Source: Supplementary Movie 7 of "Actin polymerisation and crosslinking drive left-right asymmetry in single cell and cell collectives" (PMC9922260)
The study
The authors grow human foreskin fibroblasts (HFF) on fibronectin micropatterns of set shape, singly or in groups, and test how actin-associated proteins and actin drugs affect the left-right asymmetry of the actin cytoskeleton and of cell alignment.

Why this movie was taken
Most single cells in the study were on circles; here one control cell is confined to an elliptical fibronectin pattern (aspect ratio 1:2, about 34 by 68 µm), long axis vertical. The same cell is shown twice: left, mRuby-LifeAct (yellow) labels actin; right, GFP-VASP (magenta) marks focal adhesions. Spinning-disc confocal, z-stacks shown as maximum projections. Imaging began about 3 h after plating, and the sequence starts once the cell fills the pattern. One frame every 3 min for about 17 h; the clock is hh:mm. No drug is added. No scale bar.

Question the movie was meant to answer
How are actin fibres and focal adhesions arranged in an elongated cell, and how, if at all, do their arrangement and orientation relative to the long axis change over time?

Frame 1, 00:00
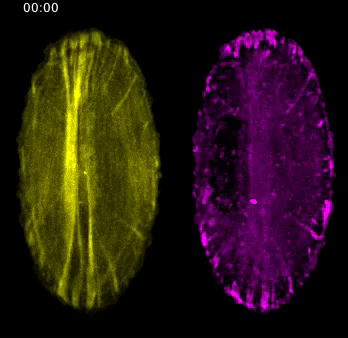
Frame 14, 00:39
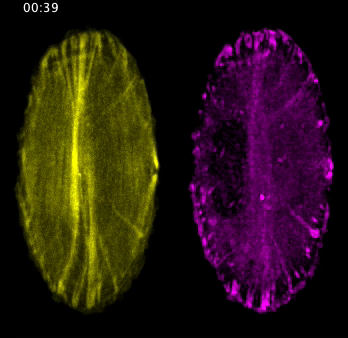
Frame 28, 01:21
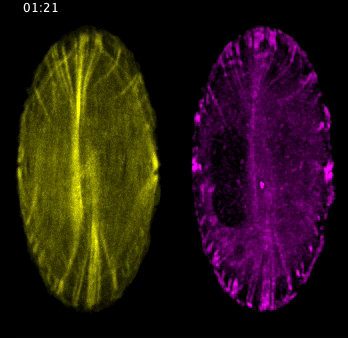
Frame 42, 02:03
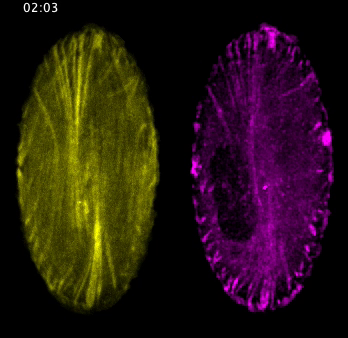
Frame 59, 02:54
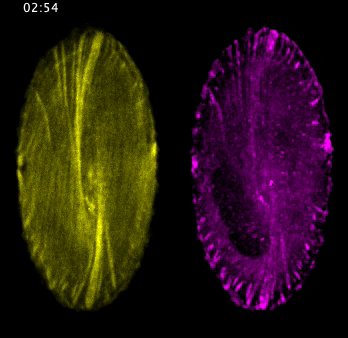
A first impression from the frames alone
The nucleus orbits the cell centre as well as spinning, and the two turns stay roughly matched. The notes treat the nucleus as spinning in place and later gliding, but its centre follows one anticlockwise path. It starts beside the left mid-flank, passes directly below the cell centre around 06:06, moves to the lower right by 08:06 and reaches the right flank near mid-height by 17:03. By rough reading of the contact sheets, that is about 150° of revolution, close to the almost 160° of spin. At 06:06 both are near 90°, with spin somewhat ahead later. The same long side therefore keeps facing the centre, and the late glide toward the upper pole looks like the last leg of this orbit. Inference: the nucleus may be carried like a raft in a cell-wide vortex, tethered to a central structure such as the centrosome, or kept tangent to the boundary by confinement. These predict different coupling between spin and orbit.

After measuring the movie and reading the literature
The nucleus circles the cell while it turns
In one oval fibroblast the nucleus travels about 155 degrees anticlockwise round the cell centre and turns by about the same total, but the two turns run up to 41 degrees out of step, and the authors' own round cell shows much the same behaviour.

What could not be tested comes first: there is no second control ellipse with a trackable nucleus, and no experiment here perturbs what moves the nucleus. The cause is inference.

In this one ellipse the nucleus does orbit. Fitted in 115 frames, it passes from the left flank, below the cell centre, to the right flank: 155° of anticlockwise orbit and 158° of anticlockwise spin in 17 h. Masks thresholded near the fit give 159° and 157°, the cell outline is stable and no frames repeat. The late glide is the last leg of this path, as the reader proposed.

'Roughly matched' holds for totals only. In frames 1-73 the nucleus slides down the flank with its axis along the wall, orbiting 73° but spinning 38°; rounding the lower pole it orbits 33° and spins 68°. The early orbit lead, 41°, is 47° in the masks; the smaller late spin lead is within disagreement between methods. The nucleus then hardly moves for several hours, its shadow split by the lower bundle. The 06:06 coincidence is about where the curves cross. Equal totals are also partly forced by geometry, because an elongated nucleus lying along one flank and then along the other must score well on both.

The one other trackable cell, the control circle of Movie 1, repeats the orbit: 476° of spin and 458° of orbit. It also falls out of step, with spin ahead by up to 45°, so I withdraw any claim that this is special to ellipses.

Carriage by the actin swirl fits best. Moving texture is anticlockwise in 4 of 4 windows in both channels, beyond shuffled controls, with synthetic flows recovered in sign. Local flow speeds failed their controls. A rigid raft is contradicted by lag, changing radius and stall. Confinement describes the early axis within 2° but gives no direction. A tether to the bright body fits poorly. The midline bundle as brake is mixed: it fades as movement resumes, but is as strong earlier while the nucleus moves fast.

The paper mentions anticlockwise nuclear rotation in this very movie, and a reviewer noted that the nucleus 'swirls around the cell'. Fig. 9 and Supplementary Figs 8 and 13 plot no nuclear track. Earlier work on circles shows nuclei following the swirl. What is left is one measured time course: a modest new case.

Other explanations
(1) Boundary confinement sets the spin once something moves the nucleus (about 22%; can add to the swirl). For: axis within 2° rms of the ellipse tangent in frames 1-73. Against: 11-17° rms later; supplies no direction. The equal totals are partly forced by geometry, since a long nucleus moving from lying along one flank to lying along the other must score near 180° in both. (2) Tether to the central body or centrosome (about 8%). For: distance to the body at listed frames 33-52 px from frame 73. Against: axis departs from facing the body by up to 46°, and the body drifts from x=+25 to -17 px; before frame 60 the brightest VASP object jumps, so no pivot can be tested; no centrosome marker. (3) Rigid rotation of the whole content (<5%): against, lag, radius change and stall. (4) Drift, splice or segmentation artefact (<3%): against, stable outline, no duplicates, mask check, Hoechst-labelled nucleus in Movie 1.

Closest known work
PMC6432717 (nearest; opened in passages): HFF on circular islands, nucleus rotates anticlockwise with the actin swirl, nuclei overlaid at 90-min intervals, enucleated cells still swirl. Same cell type, direction and proposed cause; differs in circle rather than ellipse. Left as new: a measured spin-versus-orbit time course in one ellipse, with an early slide along the flank. PMC12387757 (opened in passages): Caco-2 nucleus and surrounding cytoplasm rotate clockwise at about 50°/h; same carriage idea, other cell and direction. PMC9922260 (source). PMC10942803 (not opened; abstract opening only): chiral organelle positioning in C2C12.

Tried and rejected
Unconfined threshold tracking lost a lobe after the split. A full-resolution fit returned nothing; another script crashed. Local flow vectors: synthetic test biased in a check, and in a check the shuffled null gave as much tangential flow (0.60±0.19 px/frame) as the data; only the pooled direction test is used, and its peak positions are not read as speeds. Facing the centre did not beat following the ellipse tangent (rms 18° against 14°). My earlier claim that the spin-to-orbit ratio is close to steady in a circle failed: 71/44, 129/115, 118/143, 91/87, 66/69° in successive windows, lead 0-45°. Bundle brake mixed. Searches for a spin-orbit analysis found none; the index omits many papers.

